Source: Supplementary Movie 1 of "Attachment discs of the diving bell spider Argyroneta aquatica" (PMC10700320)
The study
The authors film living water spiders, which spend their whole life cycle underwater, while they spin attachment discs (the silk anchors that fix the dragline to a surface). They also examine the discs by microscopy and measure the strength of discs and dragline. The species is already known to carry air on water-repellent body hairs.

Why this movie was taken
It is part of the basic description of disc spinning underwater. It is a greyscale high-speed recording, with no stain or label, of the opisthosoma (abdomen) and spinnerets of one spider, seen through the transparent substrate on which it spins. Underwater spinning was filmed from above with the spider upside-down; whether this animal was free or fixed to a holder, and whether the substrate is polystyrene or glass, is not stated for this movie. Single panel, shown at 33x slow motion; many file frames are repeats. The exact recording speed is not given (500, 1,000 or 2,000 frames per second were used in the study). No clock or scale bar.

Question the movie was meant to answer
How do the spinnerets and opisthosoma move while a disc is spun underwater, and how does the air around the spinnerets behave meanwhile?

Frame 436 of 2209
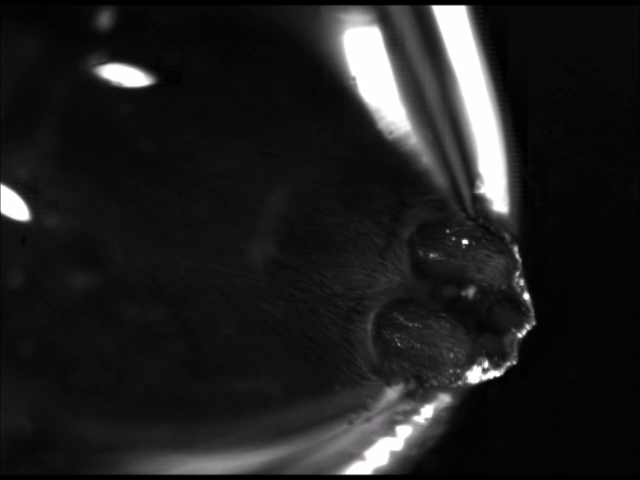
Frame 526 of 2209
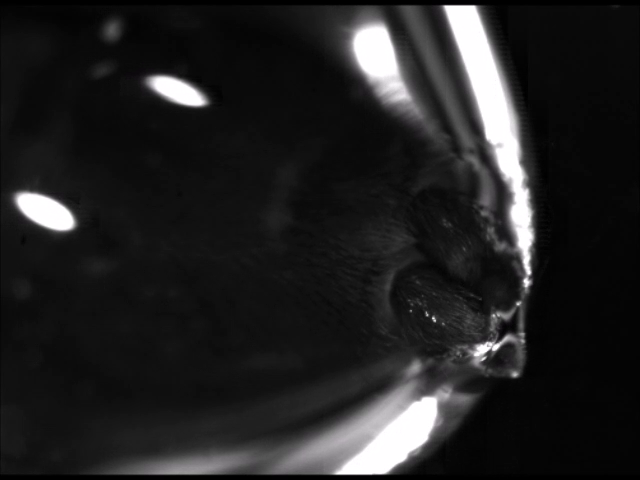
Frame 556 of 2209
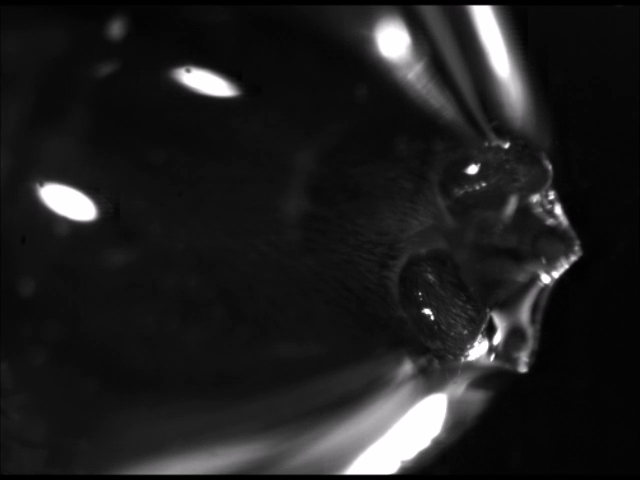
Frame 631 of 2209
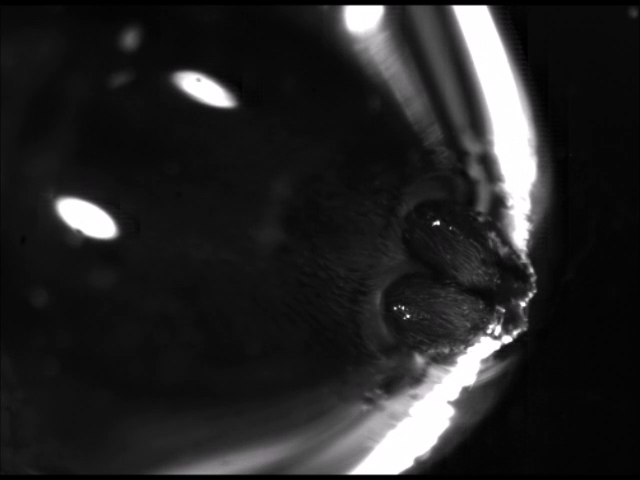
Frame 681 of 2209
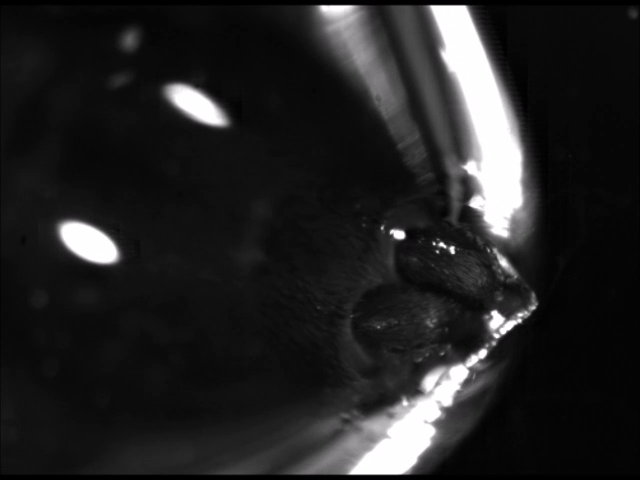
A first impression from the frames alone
Successive spreads alternate sides: about two spinneret cycles per abdominal swing cycle. At the spreads near 379, 568, 757, 883-941, 1072 and 1198-1226 the spinneret pair lies alternately toward one flank and the other, and the noted swing reversals (about 545, 765, 945, 1045) fall near spreads. My notes called the two timings partly independent. At the scale of whole cycles they look coupled roughly 1:2, with spreads near the ends of the abdominal swing. That would place successive fibre loops on opposite sides of the disc. After about 1226 the lateral position hardly changes while spinneret cycling continues, so the lateral drive seems separable from the spinneret rhythm. The positions are seen; coupled motor rhythms are inference from only six spreads.

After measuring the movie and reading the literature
Water spider's abdomen swings sideways between silk strokes
In the two filmed discs, a water spider opening both spinnerets together also swung its abdomen left and right at about half that rhythm early on, so that successive silk strokes fell toward opposite sides, and later stopped the sideways swing while the spinnerets kept going.

First, the limits. The claim needs a phase test over many discs and animals, stroke-by-stroke matching to the silk, and a perturbation or muscle recording to separate causes. None could be run: there are two discs, of unknown animal identity. A permutation test in movie 1 alone is not significant (p = 0.10).

When a water spider anchors its thread, its two anterior spinnerets part and close repeatedly, spreading glue silk. The first reader saw successive spreads lie toward alternate flanks. In movie 1 tracked abdominal cuticle lies on alternating sides at the six early spreads (5 of 5 transitions), with a swing of about 364 and a spread of about 169 frames. Spreads fall near the swing's ends but loosely: 36 frames before to 44 frames after a reversal, and the first spread has no detected reversal. After about frame 1250 the swing almost vanishes (SD 28 to 4 px) while spreading goes on, with axial steps mostly as the spinnerets close.

Movie 2, a different disc, repeats this: left, right, left, right at its first four spreads (3 of 3 transitions), then spreading without the swing.

The spinnerets open symmetrically on the abdomen, so the swing adds to one and cancels the other. In movie 1 strokes two to six are one-sided on the substrate and alternate; the first favours the same side as the second, so sides alternate at 4 of 5 transitions, and late strokes all favour the lower side. In movie 2 only two strokes are clearly one-sided (right/left 29/87, then 102/30 px); the first is even (52/50) and later ones favour the right (77/44, 64/50, 52/28). The silk left in movie 1, a cluster followed by two zigzags, fits two phases.

So the movement is seen in 2 of 2 discs. The cause is untested. Stroke-by-stroke steering, or a reaction to freshly stuck silk, would explain the loose timing and uneven swings as well as coupled rhythms would. That the swing can stop while the spinnerets continue is seen twice.

The source paper describes symmetric spinneret strokes and abdominal movement along the body axis, against alternating spinnerets in land spiders. Its Fig. 4 plots tip paths that include early side excursions, without time; one of its three discs shows no obvious wide cluster. The side swing and its timing remain as new. Searches found no report, but the main land-spider spinning-track papers could not be opened. The next test is an abdominal marker on the authors' twelve tracked discs.

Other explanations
1) Chance or unrelated slow drift: p = 0.10 for movie 1 alone, and with reversals every 104-212 frames a spread often lies near one by chance. Against: repeat in movie 2 with the same later stop. ~10%.
2) Early steering or searching, loosely paced by each stroke, with no fixed 1:2 rule: for, variable lags and unequal movie-2 swings; not excluded. ~35%.
3) Passive reaction to one-sided adhesion or silk pull: not excluded; needs force or muscle recording. ~20%.
4) Spinneret opening drags nearby cuticle: patches away from the spinnerets move together, and the shift flips sign though opening is alike. ~3%.
5) Holder or stage motion: in movie 1 substrate specks look fixed in the panels (not tracked numerically), and the swing stops while spinning goes on. ~2%.

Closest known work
Nearest opened: PMC10700320 (source): same movies; symmetric strokes, axial abdominal movement, tip paths in Fig. 4. Left as new: the sideways abdominal swing, its timing relative to spreads, and its loss in the later phase.
PMC11289648 (passages read): Pholcus anchors are bi-symmetrical looping glue trails filmed at 1000 fps; nothing on abdominal swing in those passages.
PMC8046689 (passages read): cribellate spinneret kinematics, cites speeds during attachment discs; nothing on swing/spread phase in those passages.
PMC12669833 (passages read): adhesion of riparian spiders' discs only.
Not found by search and not opened: comparative spinning-track papers by Wolff and colleagues and Eberhard 2010, cited in the above; they may describe abdominal swaying in land spiders and are the main risk to novelty.

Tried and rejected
Patch (350,230) beside the upper spinneret left out because its track diverges from the others. Frame-difference trace not used as phase signal. First movie-2 tracking failed for memory; later patches started to reach ms 934. 'Every stroke is one-sided and alternates' dropped: first stroke near even in movie 2 and weakly uneven in movie 1, and movie 2 favours R from 541 ms on. The click-noise simulation (97.8%) tests only that successive asymmetry values zigzag, not that the favoured side alternates, so it is not used as support. Alternation count in movie 1 is not proof (p = 0.10).

